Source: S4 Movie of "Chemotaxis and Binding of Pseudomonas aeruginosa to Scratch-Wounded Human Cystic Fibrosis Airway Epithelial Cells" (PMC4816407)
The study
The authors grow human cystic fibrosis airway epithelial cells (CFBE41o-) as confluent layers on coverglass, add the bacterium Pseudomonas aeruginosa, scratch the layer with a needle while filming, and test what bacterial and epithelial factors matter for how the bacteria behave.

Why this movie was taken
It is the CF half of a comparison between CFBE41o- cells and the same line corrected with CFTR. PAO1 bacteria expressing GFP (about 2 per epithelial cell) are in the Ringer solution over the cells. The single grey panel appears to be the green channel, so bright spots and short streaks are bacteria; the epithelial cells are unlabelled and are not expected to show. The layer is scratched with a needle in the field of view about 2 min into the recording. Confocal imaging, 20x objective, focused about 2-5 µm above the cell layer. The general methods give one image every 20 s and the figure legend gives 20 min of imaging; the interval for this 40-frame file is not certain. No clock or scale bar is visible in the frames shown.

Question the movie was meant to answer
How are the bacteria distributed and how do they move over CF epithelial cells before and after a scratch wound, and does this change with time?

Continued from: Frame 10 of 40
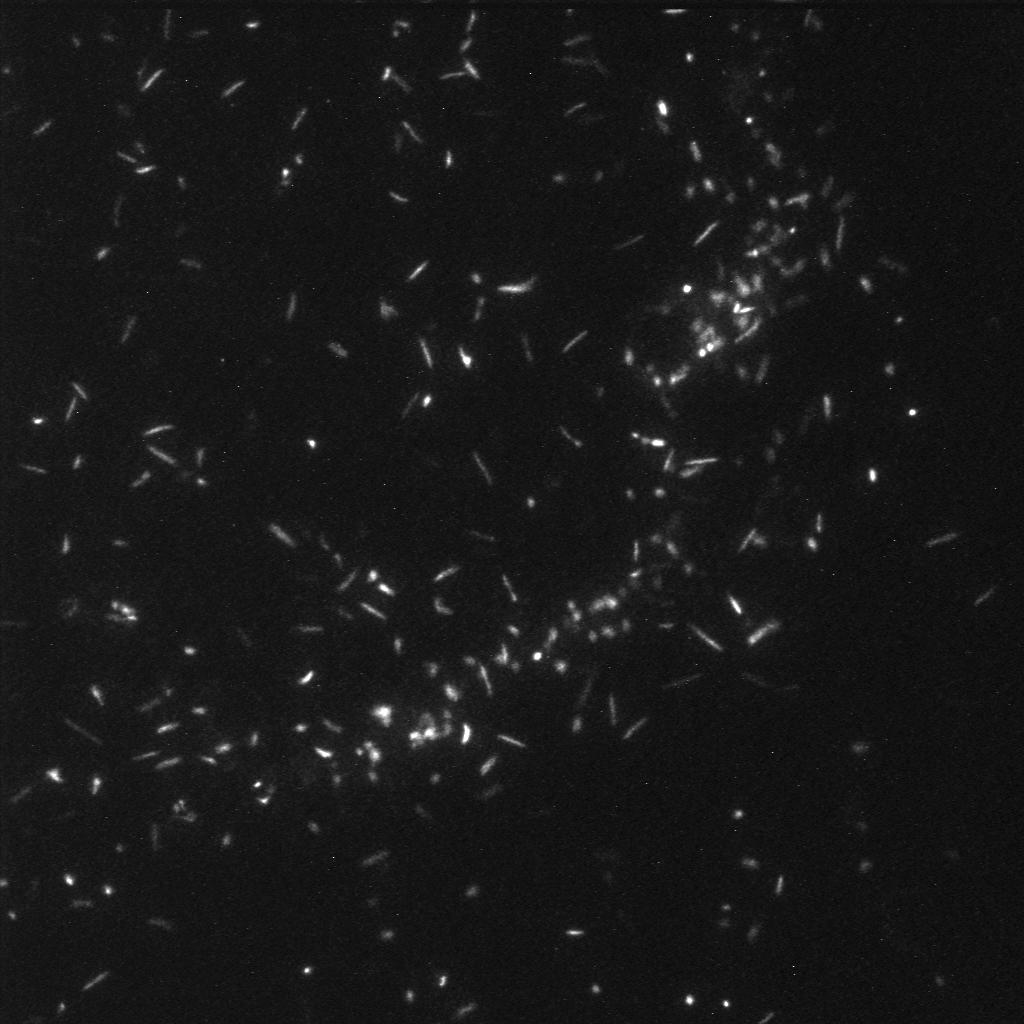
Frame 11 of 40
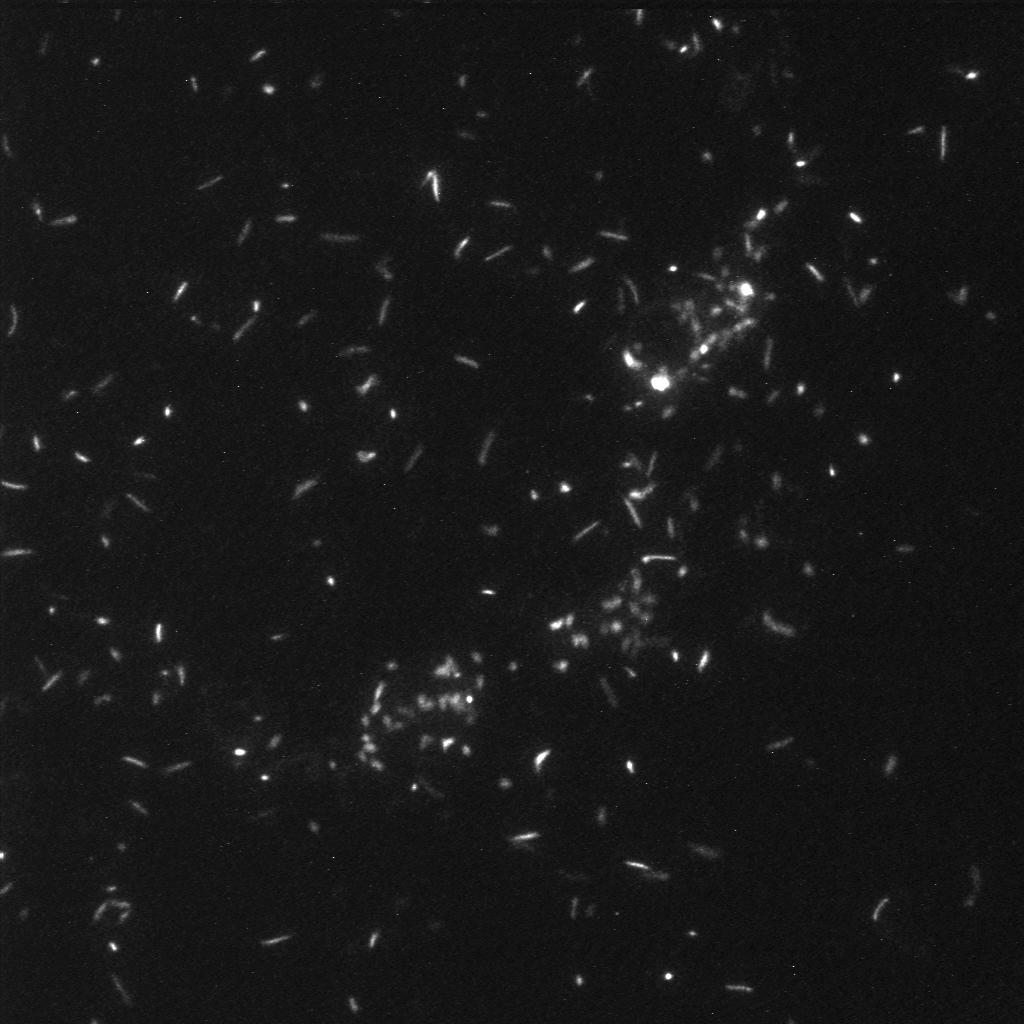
PAO1 are condensing from a continuous band into separate patches, probably because retention is strongest at particular damaged cells or debris rather than uniform along the track. The diagonal arm now has gaps, leaving one loose group in its middle and a denser one at its lower end, while the outlying stretches beyond them have thinned. Total numbers fall by about a seventh for a second frame, mostly among bacteria away from the ring, so swimmers are leaving the slice as well as redistributing.

The ring gives the best evidence of attachment. Bacteria on its left and lower rim keep their sites and become much brighter, probably as more bacteria pile onto them, although sharper focus could contribute. A straight row also runs along its outer side, as if bacteria follow a membrane edge or fibre of debris. In the lower patch, bacteria form short rows and a curved outline that may trace another injured cell, but most positions there are new, so firm attachment is unproven. Between patches and across the surroundings, varied streaks show continued swimming.

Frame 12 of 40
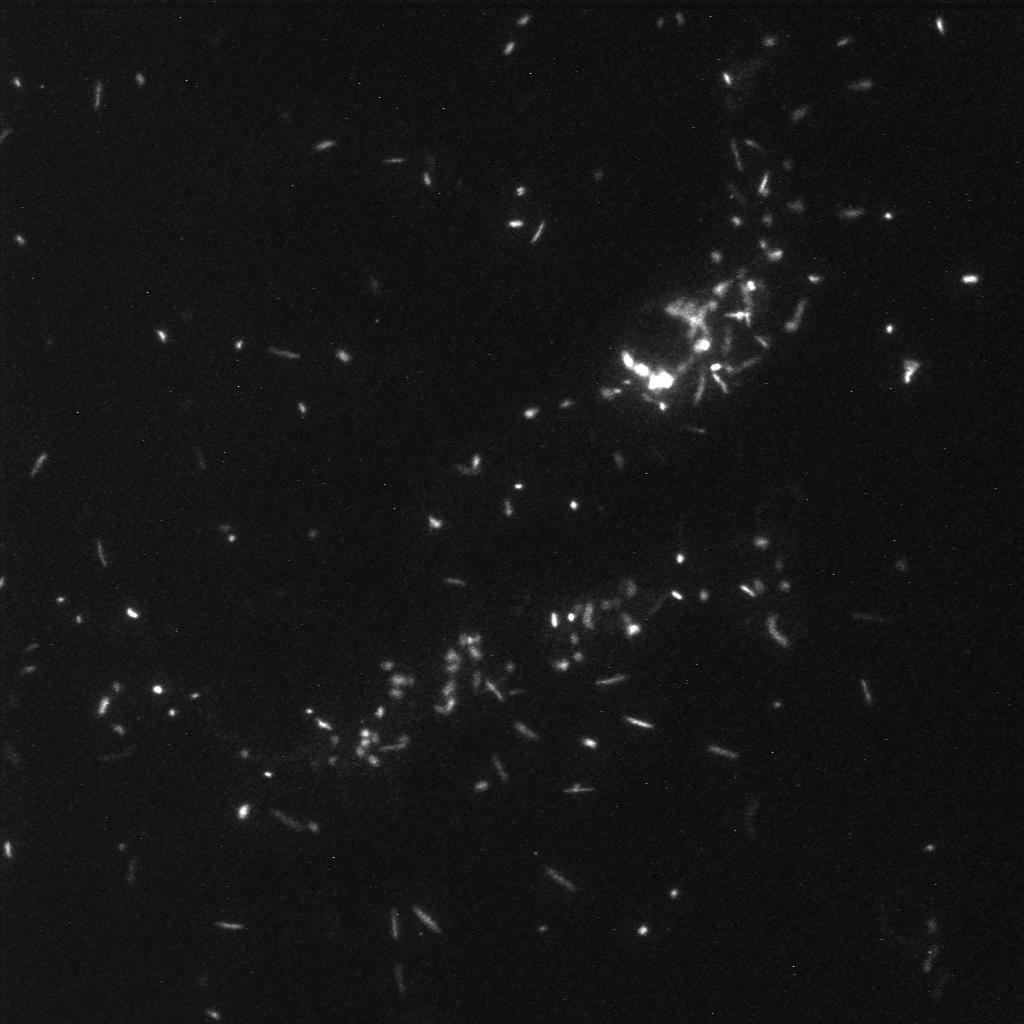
PAO1 are now concentrating most strongly at the ring while the surroundings empty, especially the region above and to the left, where far fewer swimmers remain than a frame ago. Along the lower rim, the two earlier bright sites persist and a third fills the gap, making a nearly continuous arc. This fits bacteria adding to an anchored cluster, probably on damaged cell membrane or exposed matrix. The interior stays dark, while a diffuse mass thickens on the opposite rim, perhaps bacteria crowded out of focus on debris. Some of the depletion elsewhere could reflect bacteria leaving the thin slice.

The lower arm rearranges instead of growing: the stretch linking it to the ring has largely cleared, leaving two separate accumulations. The curved outline and short rows have not persisted, so my suggestion that they traced an injured cell is weakened. Half of the straight row beside the ring has also gone, so those bacteria were only loosely held.

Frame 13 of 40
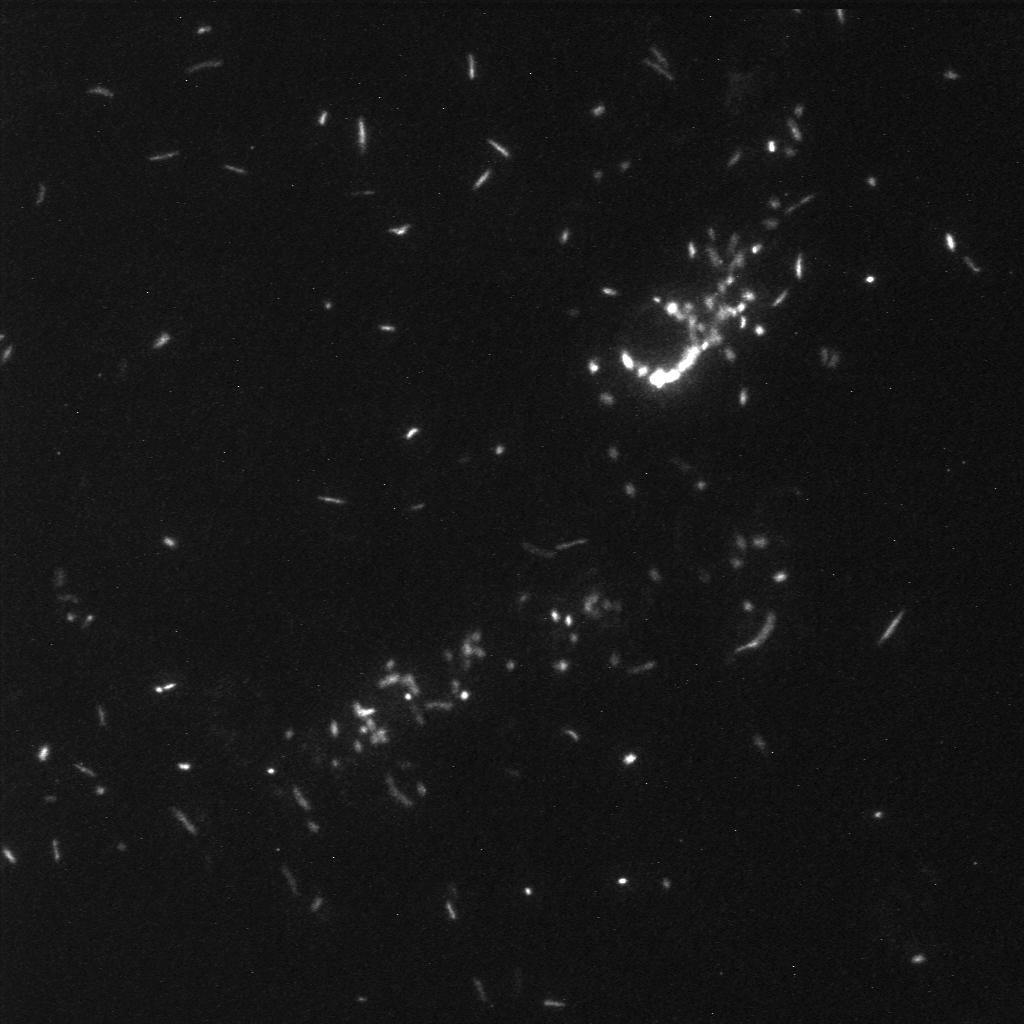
PAO1 are extending their anchored cluster along the ring, probably because exposed membrane or matrix there holds arriving swimmers better than the rest of the wound. The bright bacteria at the left and bottom of the rim keep their sites, while the dim strand beyond them becomes a thick, bright line reaching round to the opposite side. That is fast for bacterial division, so recruitment is more likely, though bacteria moving into focus could add brightness. The interior stays dark, consistent with bacteria coating the outside of a cell body.

The diffuse mass on the opposite rim now resolves into spots and branching chains, supporting crowded bacteria, perhaps on debris strands. On the lower arm, the patch nearer the ring thins, but a close pair holds its place, suggesting attachment, and the denser patch persists.

Swimmers in the upper-left surroundings thin a little further and are now under a third as common there as four frames ago. The depletion is therefore a sustained decline while the ring gains bacteria, though many may have left the slice and not joined it.

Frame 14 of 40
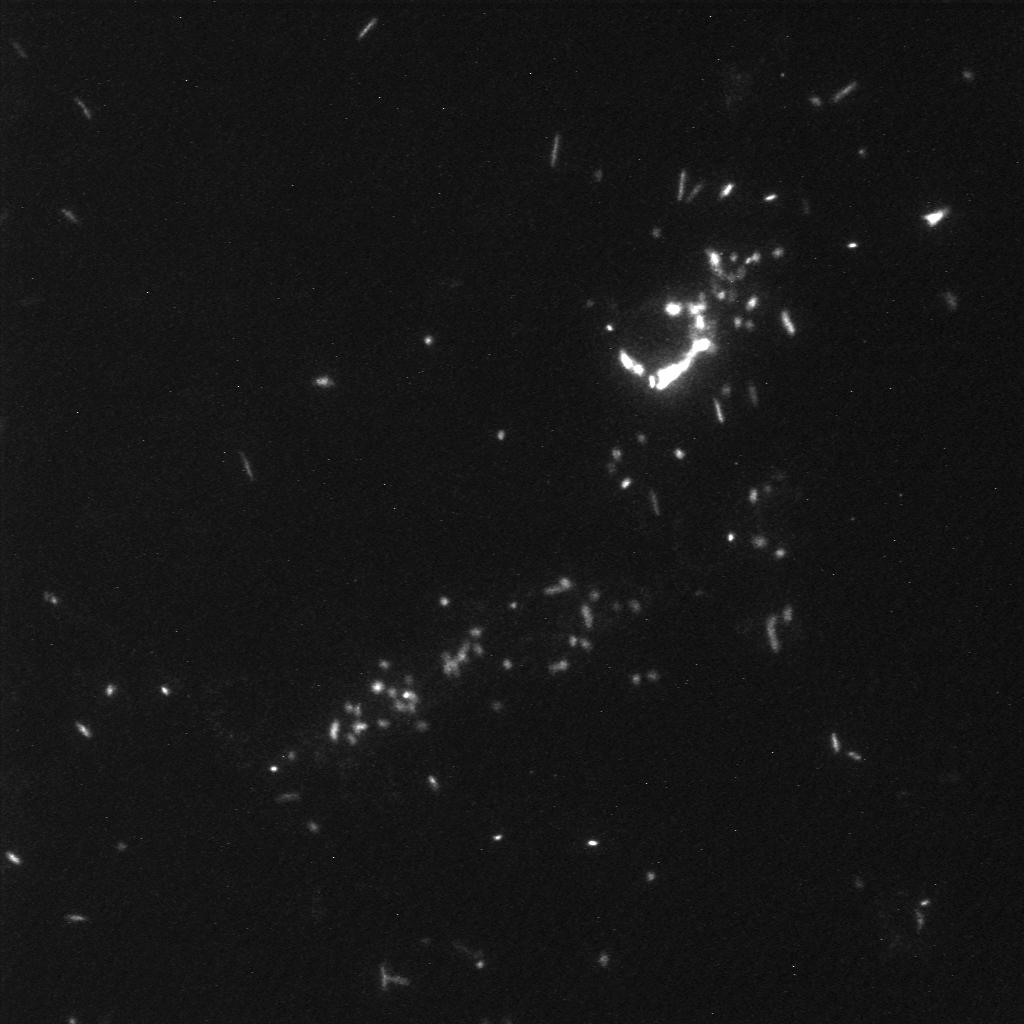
PAO1 are consolidating on the ring. Bacteria now line more of its circumference, as expected if damaged membrane or exposed matrix retains each new arrival; on other epithelia, P. aeruginosa aggregates on apoptotic and necrotic cells while binding little to the living apical surface (PMC5158079). The lower strand has thickened into an almost continuous, straighter band, the two left-rim sites have merged into a short row, and a bright column now climbs the side facing the former branching mass. The upper-rim spot keeps its site and brightens, which supports attachment there. A small gap opens at the bottom, so the cluster is still rearranging, or the cell surface beneath is changing shape.

The branching chains beyond the ring have broken up into scattered spots, so most of those bacteria were only loosely held; some may have joined the rim.

Swimmers in the upper-left surroundings have fallen again, to less than half of a frame ago, so depletion there continues, though bacteria can also leave the slice. On the lower arm, the loose patch persists without growing, but the close pair I called attached is gone.

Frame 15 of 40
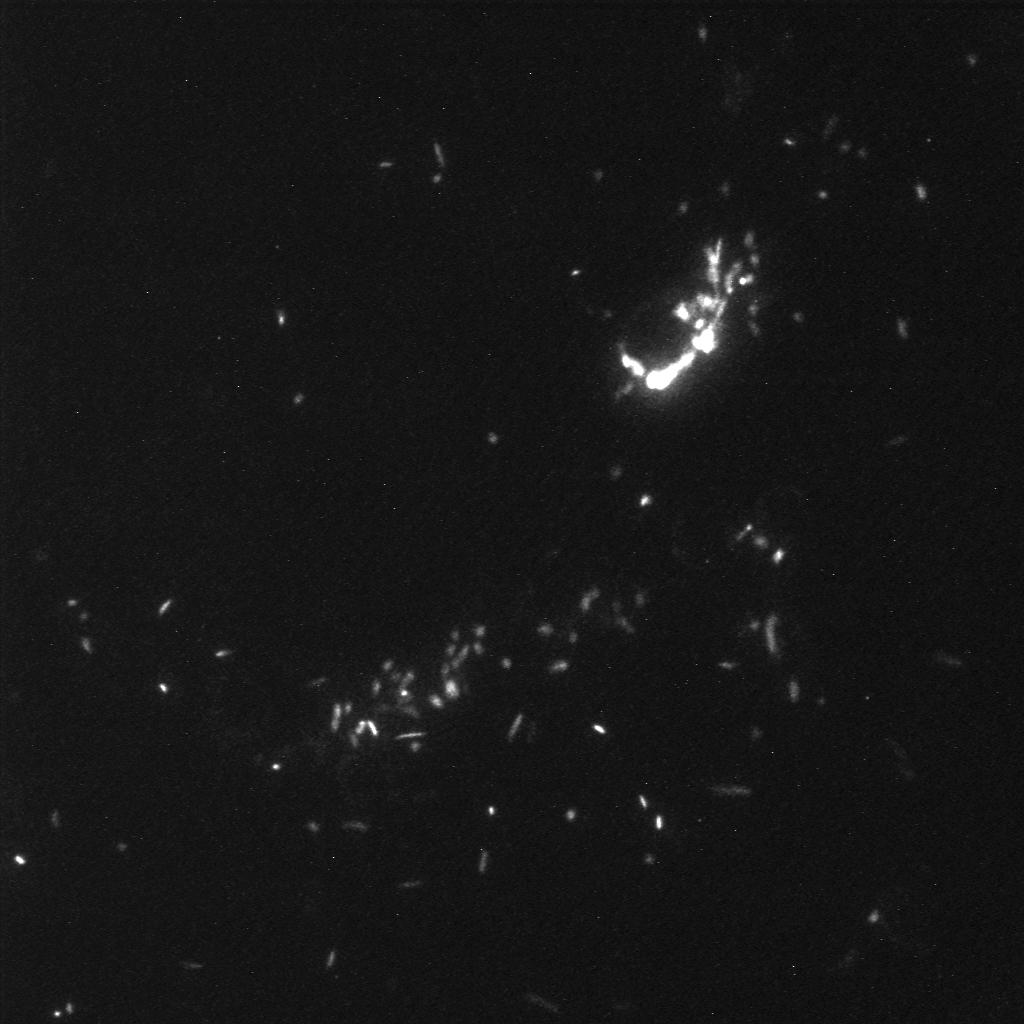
PAO1 are packing into fewer, denser clusters on the ring, probably because bacteria already held there, or the damaged membrane beneath them, retain newcomers. At the bottom of the rim the small separate spot has merged into a bright bulb at the end of the lower band, nearly closing the gap to the left row, while a second clump thickens at the band's other end. The rest of the band keeps its site, supporting firm attachment.

Beyond the second clump, scattered bacteria have given way to thin lines running outward, one of them forked. They probably line a cell edge or debris fibre, since free swimmers would not readily align end to end, though slow swimmers blurred during the scan could contribute. The bright upper-rim spot has shifted sideways and changed shape, so it was less firmly anchored than I suggested, or its support moved.

The lower arm keeps its loose patch without comparable condensation. Swimmers remain sparse in the upper-left surroundings but are still common below that arm, so depletion is uneven.

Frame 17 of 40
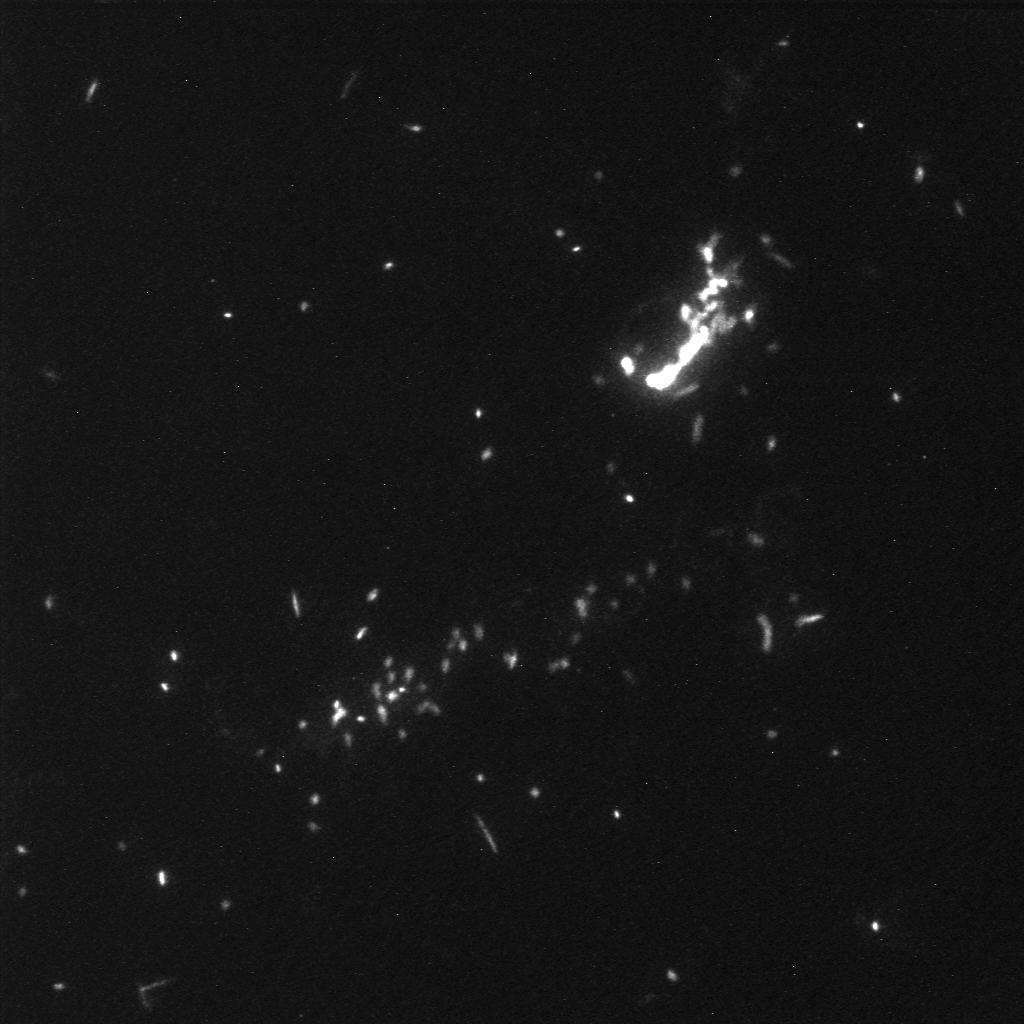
PAO1 continue to compact on the ring, turning a looser arrangement into a denser core. The lower band briefly breaks into separate clumps, then closes into one thick, straighter strand that takes in the second clump, while the left-rim row shrinks to a single spot. Bacteria therefore seem to be held on a surface that still shifts, probably damaged membrane or debris that they can tug or that retracts. The thin forked lines have given way to a beaded chain of compact bacteria, which favours a debris strand gaining bacteria over motion blur. The ring's far side remains a faint, nearly bare outline, so retention is local and not uniform around this cell.

Along the lower arm, several dim bacteria keep the same sites over successive frames, far more than chance overlap would give and better evidence for attachment than before, yet no dense core forms there. The upper-left surroundings gain a few visitors but stay nearly empty, with about a sixth of the bacteria they held at their most crowded, so the depletion persists.

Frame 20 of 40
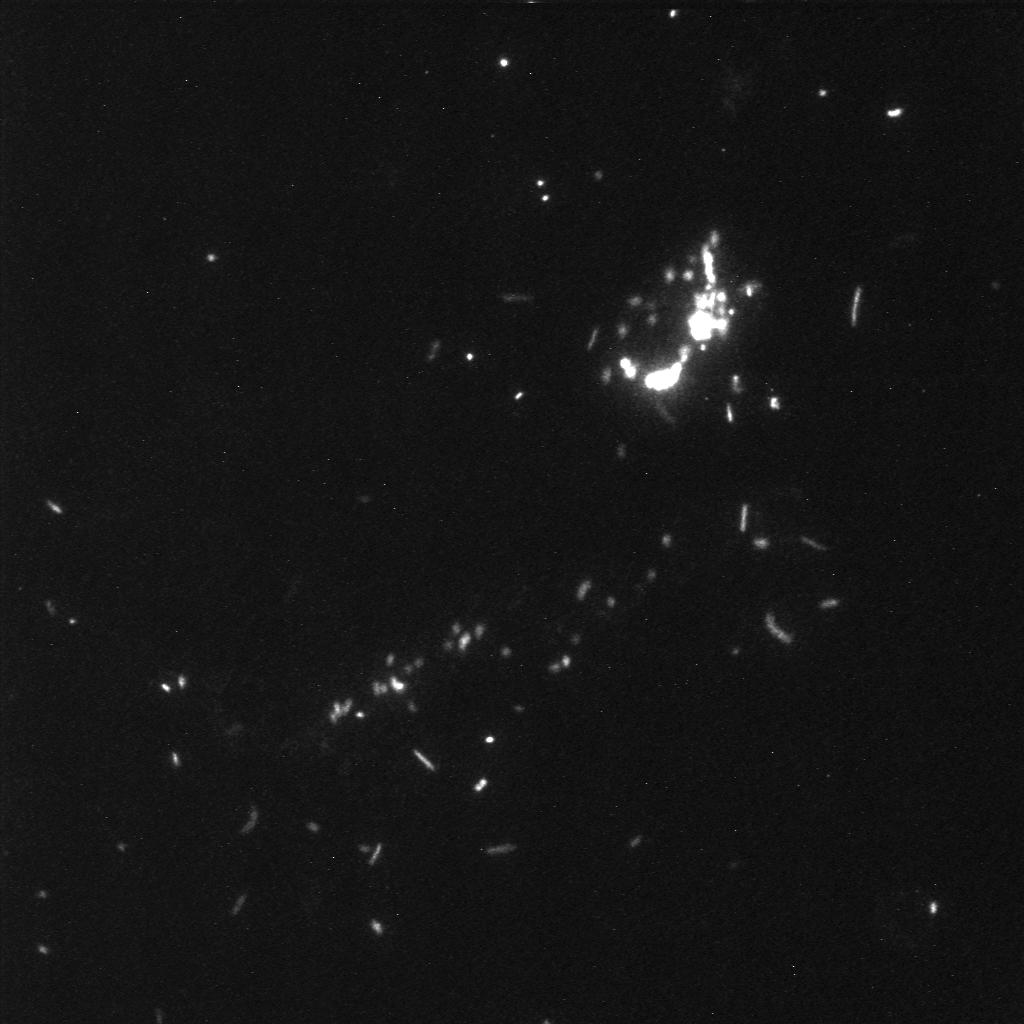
PAO1 on the ring are gathering into two dense aggregates, and the strand that joined them is thinning out. The upper end of the band first swells into a bulb, taking in the diffuse mass beside it. The middle then narrows until only a few bacteria bridge the two clumps. Bacteria probably pull together through pili or adhesins, or ride on damaged membrane that is contracting; these frames cannot separate the two. The beaded chain above straightens into a tighter row, as if its supporting strand were drawn taut.

The ring's far side, which I called nearly bare, now carries several dim bacteria, with one or two just inside the outline. Retention is therefore spreading around this cell, though the newcomers may not be firmly attached.

The lower arm thins to a narrower line. A small trio near its middle keeps its sites, supporting attachment, while losses around it suggest that most neighbours were only visiting. Swimmers still cross the surroundings in varied directions.

